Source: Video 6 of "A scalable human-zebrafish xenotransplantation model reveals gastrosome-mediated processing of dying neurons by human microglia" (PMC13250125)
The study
The authors inject microglia-like cells made from human iPSCs into the optic tectum of 2-day-old zebrafish embryos, film them in the living brain, and test how they deal with dying neurons.

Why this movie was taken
It is part of the basic description of how the unmodified (WT) transplanted human cells behave around dying host neurons. Human cells carry cytoplasmic GFP (green). Apoptotic zebrafish neurons are marked by the secA5-BFP reporter, described as orange (yellow-orange in the frames). The red dot is an overlaid tracking mark, placed on one orange object in the first frame. The matching figure panel gives the host as an irf8 mutant, which lacks its own microglia, at 3 days post fertilization, 1 day after injection, filmed by light-sheet microscopy. Single panel, one frame every 5 min, printed clock 0 to 135 min. The scale bar is unlabelled; it is 5 µm in the matching figure, probably the same here.

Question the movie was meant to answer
How, if at all, does a transplanted human microglia-like cell interact with nearby apoptotic zebrafish neurons, and what happens to the marked one over time?

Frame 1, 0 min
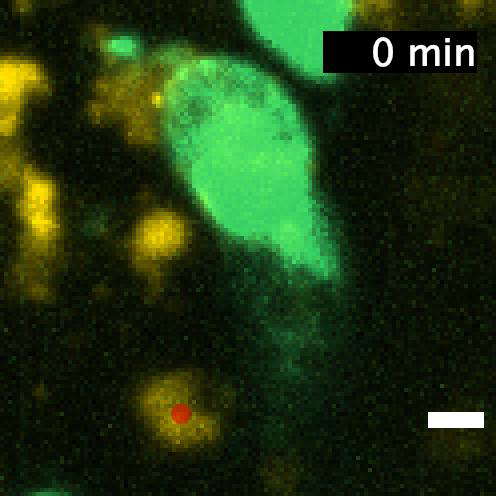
The system is a human iPSC-derived microglia-like cell living among dying neurons in the optic tectum of a zebrafish that lacks its own microglia, so the human cell faces corpses that resident microglia would normally clear. Apoptotic neurons expose phosphatidylserine, which secreted annexin V (secA5-BFP) binds. In other work, microglia sense such cells through released nucleotides and phosphatidylserine receptors, extend processes, wrap the corpse in a phagocytic cup and digest it in an acidifying phagosome. The movie probes whether a human cell can carry out these steps on fish neurons across the species gap.

At the start, the human cell has a bulky, pear-shaped body a little over 20 µm long if the bar is 5 µm, tapering at one end. Faint GFP continues beyond the taper, probably a thin or out-of-plane process. Small GFP-poor spots at the blunt end are probably vesicles or vacuoles; none holds clear secA5 signal, so no swallowed corpse is evident. One dim apoptotic neuron abuts this end and a brighter one lies beside the flank, but contact alone does not show uptake. The marked neuron, nearly 7 µm across, is still separate: about 13 µm lies between it and the cell body, and about 5 µm between it and the faint GFP of the process. At least two other human cells reach into the field, one beside the body and one, barely in view, on the far side of the marked neuron.

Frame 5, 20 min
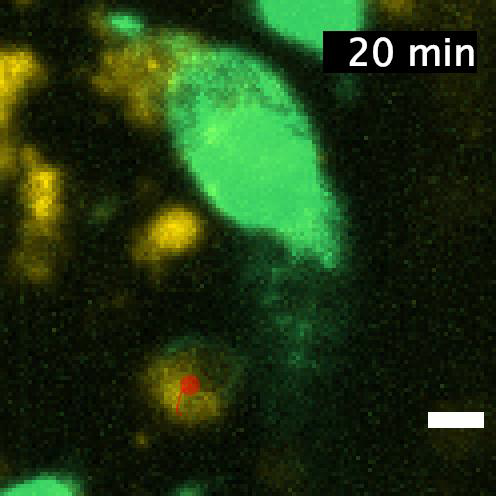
The human cell is probably starting to engage the marked neuron with a thin process while its body stays where it was. Until 15 min no clear GFP bordered this corpse; at 20 min a faint GFP arc curves around the side nearer the human cell. This fits an early phagocytic cup, in which actin-driven membrane spreads over exposed phosphatidylserine, as known from other phagocytes. The rim is incomplete and seen at only one time point, so engulfment is not shown. Its source is also uncertain: the hazy GFP beyond the taper is the likeliest, but no continuous bridge is visible, and another human cell is moving into view on the opposite side.

Within the hazy process, a dimmer round space about 6 to 7 µm across with a faint GFP border already shows at 5 to 15 min. It holds no secA5 signal, so the process carries a large compartment, or is looped around something unlabelled, before it touches this corpse.

The marked neuron shifts about 2 to 2.5 µm, but neighbouring corpses move roughly the same way, so tissue drift may explain much of this; it is not evidence of pulling. The two nearer corpses remain outside, showing that proximity alone has not triggered uptake. GFP-poor vesicles at the blunt end rearrange without gaining clear secA5 signal.

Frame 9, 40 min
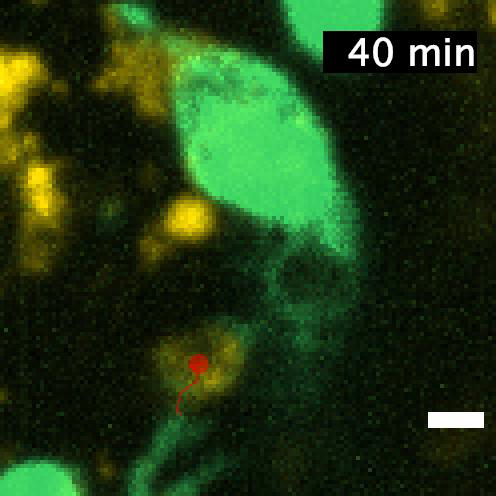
The human cell is probably holding the marked neuron with a thin process rather than crawling to it. GFP persists along the corpse's near side, and by 30 min a faint band runs from that side into the hazy process below the taper, so the first human cell, not its neighbour, is the likely source. The border strengthens into a small cap by 35 min, and a faint strand still leads to the process at 40 min. This supports the earlier idea of a phagocytic cup, though a closed rim is still not visible.

Within that process, the dim secA5-free space seen earlier becomes a clear GFP-bordered ring about 7 µm across by 35–40 min. It may be a large vacuole or a looped membrane sheet rather than a phagosome holding a labelled corpse.

The second human cell, meanwhile, extends a forked process from the opposite side, one branch of which comes within about 1 µm of the corpse at 40 min. Contact is not seen, but two cells may be surveying the same target. The corpse moves another 2 to 2.5 µm, the flank corpse nearly 2 µm and the human cell body less than 1 µm, so any net approach is only about 1 to 2 µm. The two nearer corpses remain outside.

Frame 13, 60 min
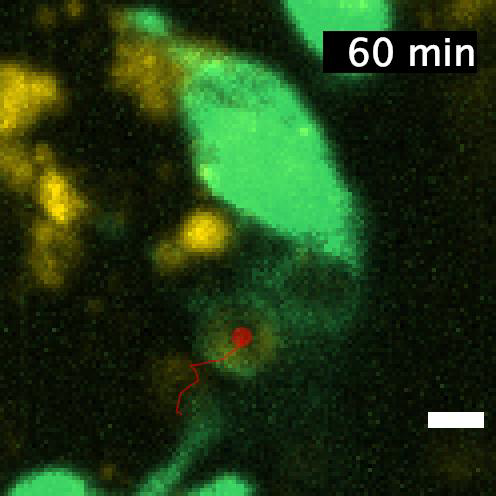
The human cell now encloses the marked neuron and draws it in, with its process doing the work while its body stays put. The GFP cap spreads around the corpse at 45 min and forms a complete rim about 7 µm across in this plane by 50 min, as expected if a phagocytic cup closes into a phagosome, although sealing in depth is not shown. The loaded process then shortens: the fastest step, about 2 µm, comes between 50 and 55 min. Over the whole interval the corpse moves roughly 4 µm toward the cell beyond the shared drift, so this is real transport, perhaps by actomyosin contraction of the process or by microtubule motors; neither is labelled here. By 60 min its rim merges with the GFP process around the secA5-free ring.

The second cell's branches withdraw at 50 min while the rim persists, supporting the first cell as the engulfer; one later re-extends toward a dim secA5 remnant. This remnant first stands out as a lobe outside the rim at 45–50 min and stays behind, perhaps a torn corpse fragment or a separate corpse. The enclosed secA5 signal falls to about half between 40 and 60 min. The part left behind explains some of this; loss of material or a change of depth could explain the rest as well as early digestion. The two nearer corpses remain outside.

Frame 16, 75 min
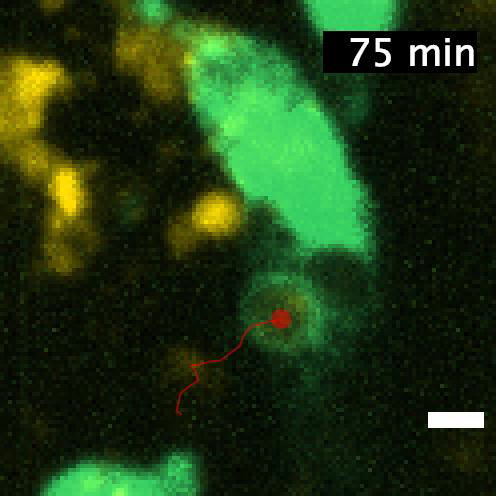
The human cell is hauling the enclosed neuron inward, which is what a phagocyte does when it delivers a phagosome toward the cell body for digestion. The GFP rim stays a nearly continuous ring, becoming brighter as it narrows only slightly, from about 7 to 6 µm across. Beyond the shared drift the corpse travels roughly 2.5 µm over the interval, coming to lie against the secA5-free compartment below the taper. Zebrafish microglia likewise take most corpses at the ends of long extensions, within which microtubules surround the new phagosome, and then carry them to the body (PMC9674339). In macrophages, dynein contributes more to moving large phagosomes than small ones (PMC5719076). No motor or filament is visible here.

Inside the ring, secA5 signal dwindles to a faint, uneven patch by 75 min, about half its level at 60 min, while the flank corpse stays bright, so general bleaching is unlikely. Early degradation or quenching is possible, as is a shift in depth; the small narrowing of the ring does not show digestion.

The dim remnant drifts only with the tissue, so it is not attached to the phagosome; it may be a piece left behind or a separate corpse. The second cell retracts its process to a stub without taking it. A shallow GFP-poor dip also forms in the body's underside beside the flank corpse at 70–75 min. The two nearer corpses remain outside.

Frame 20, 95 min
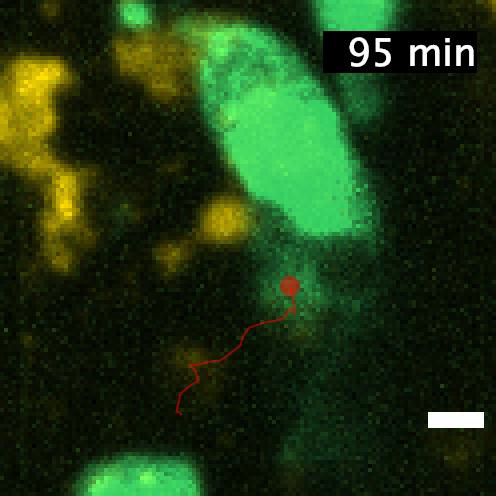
The human cell keeps the enclosed neuron in its process near the body, and the phagosome is probably being remodelled or leaving the focal plane. The GFP ring stays almost in place from 75 to 85 min. Its side away from the cell body then fades at 90 min, and by 95 min the ring has become a hazy GFP patch without a clear lumen. The tracking mark jumps about 2.5 µm toward the body between 90 and 95 min, but the last faint secA5 signal lies near the patch's far edge and does not clearly follow. That step is therefore weak evidence of transport.

Shrinkage and digestion of the corpse could produce this, but so could tilt or a depth shift: the neighbouring secA5-free compartment also loses its sharp border, and the flank corpse dims slightly at 95 min. Degradation remains unproven.

The flank corpse stays outside despite hazy GFP beside it, and its dim secA5 tail becomes a more separate fragment. The left-behind remnant persists, while the second human cell fully retracts its stub and rounds up.

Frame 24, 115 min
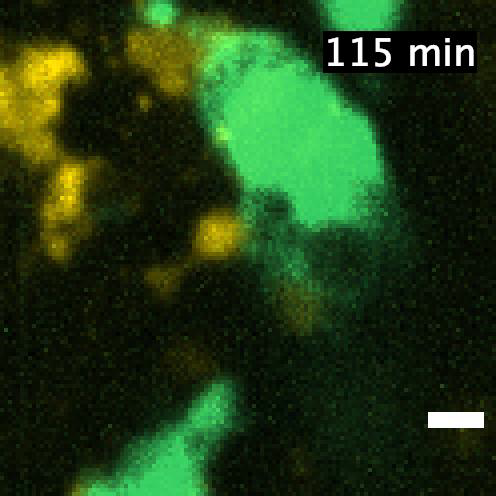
The human cell most likely keeps secA5-labelled material in its process while that process draws slowly inward; delivery of the marked neuron to the body rests on the tracking mark alone. The mark travels nearly 4 µm by 100 min and another 1 to 1.5 µm by 105 min, reaching the underside of the body, where it ends, but no secA5 signal goes with it.

A faint secA5 patch instead stays at the far end of the process at 95–105 min. It then brightens at 110–115 min to approach the level that the enclosed neuron had at 75 min, and shifts about 2 µm toward the body. It may be retained corpse material or another corpse coming into focus. If it is the former, the earlier fading was largely a depth effect, so complete digestion is not supported.

By 115 min a GFP-poor pocket about 3 µm wide indents the body near the mark's last position. It could be a smaller, maturing phagosome that has lost its label. However, a shallower dip was already there at 75 and 90 min, before the mark arrived, so an unrelated vacuole or fold is at least as likely.

At 100 min a thin GFP branch reaching several micrometres beyond the far end of the process is probably the same cell surveying; it is gone by 105 min. The second cell re-extends forked processes at 100 min; one passes the left-behind remnant at 105 min, then shortens and thickens without taking it. The flank corpse stays outside, despite GFP alongside it.

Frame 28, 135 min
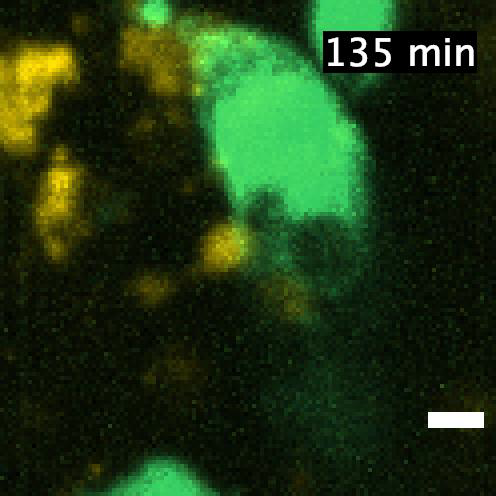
The human cell now keeps a stable set of internal compartments against its body, the state expected of a phagocyte processing cargo, though digestion is still not shown. The 3 µm pocket, near where tracking ended, persists through 135 min without clear shrinkage and holds no secA5 signal. Beside it, a roughly 7 µm GFP-poor compartment gains a sharper rim from 120 min; it is probably the earlier secA5-free ring, now nestled under the body.

The secA5 patch at the process strengthens to a peak at 125 min, matching or slightly exceeding the level in the enclosed neuron at 75 min, and remains nearly as strong at 135 min. It also lies closer to the body than at 115 min. A passing flicker is therefore unlikely, and steady degradation of this material is not supported, but retained corpse material and a separate corpse remain indistinguishable.

The flank corpse shifts about 1.5 µm closer to this underside relative to the body, and GFP overlaps its near side at 125 and 135 min. This may be probing; no closed rim forms.

The second cell shortens its process by 120 min, extends a branched one by 130 min and withdraws it by 135 min, consistent with rapid surveillance. A GFP loop at 125 min has no visible parent. The left-behind remnant remains untaken.

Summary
A microglia-like cell clears a dying neuron by reaching it with a process, wrapping it in membrane and carrying the phagosome inward for digestion. Here the human cell performs the reaching, wrapping and transport with a thin process while its body stays nearly in place. The marked neuron starts separate at 0 min. A GFP arc borders it at 20 min, a faint band links it to the process by 30 min, a cap forms by 35–40 min and the rim is complete in this plane by 50 min. Between about 45 and 75 min the process draws the neuron inward by roughly 5 to 6 µm beyond tissue drift, perhaps by actomyosin contraction, microtubule motors or both. The GFP ring narrows only from about 7 to 6 µm while its secA5 signal fades. From 90 min the ring blurs, and its fate becomes uncertain. Tracking ends at the body at 105 min without any secA5 signal at the mark, near a GFP-poor pocket that persists to 135 min but had a shallow forerunner before the mark arrived. A secA5 patch in the process meanwhile regains the 75 min level by 120–125 min. Two nearer corpses stay outside throughout.

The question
The movie answers this partly. It clearly shows that a human microglia-like cell can contact, enclose and transport an apoptotic zebrafish neuron: contact is suggested at 20–40 min, the rim closes in this plane at 50 min, and the enclosed neuron lies near the body at 65–85 min. This supports phagocytosis across the species gap, although sealing in depth is not visible. The transport is the stronger evidence, because in another film of this study a human cell wraps a corpse, lets it go and only later wraps it again and pulls it in. Digestion is not shown. The secA5 signal falls by 75 min while the neighbouring corpse stays bright, which fits degradation or quenching, but the signal that returns in the process at 110–135 min makes a depth shift at least as likely. Nor does uptake by itself remove the label: in a further film, secA5 material inside a human cell stays bright for over 70 min. This is one event in one cell, so it gives no rate.

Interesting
1. The human cell takes a distant, dim corpse but leaves two nearer ones, one of them brighter. In zebrafish microglia, abandoned engulfments do not track with the corpse's stage or distance, and a cell takes one neuron at a time as its centrosome moves into one branch (PMC9674339). Process state may therefore matter more than the corpse. The observation is firm within this plane; the cause is a guess. Score many corpses in 3D by age, secA5 level and distance, and label the centrosome of the human cells.

2. A secA5-free compartment about 7 µm across sits in the process before the marked neuron is touched, dimly from 5 min, clearly from 35–40 min and probably to 135 min. It could be an older phagosome that has lost its label, a macropinosome or an unlabelled enclosed cell. Its presence is fairly sure, its identity unknown. Test with LAMP1 and pH reporters, a fluid dye and a general neuronal label.

3. A dim secA5 remnant stays where the neuron was drawn away, and the second human cell probes the site without taking it. The corpse may have torn, leaving a poor target; a separate corpse is also possible. Confidence is low. Test with photoconverted single neurons and 3D imaging of both cells.

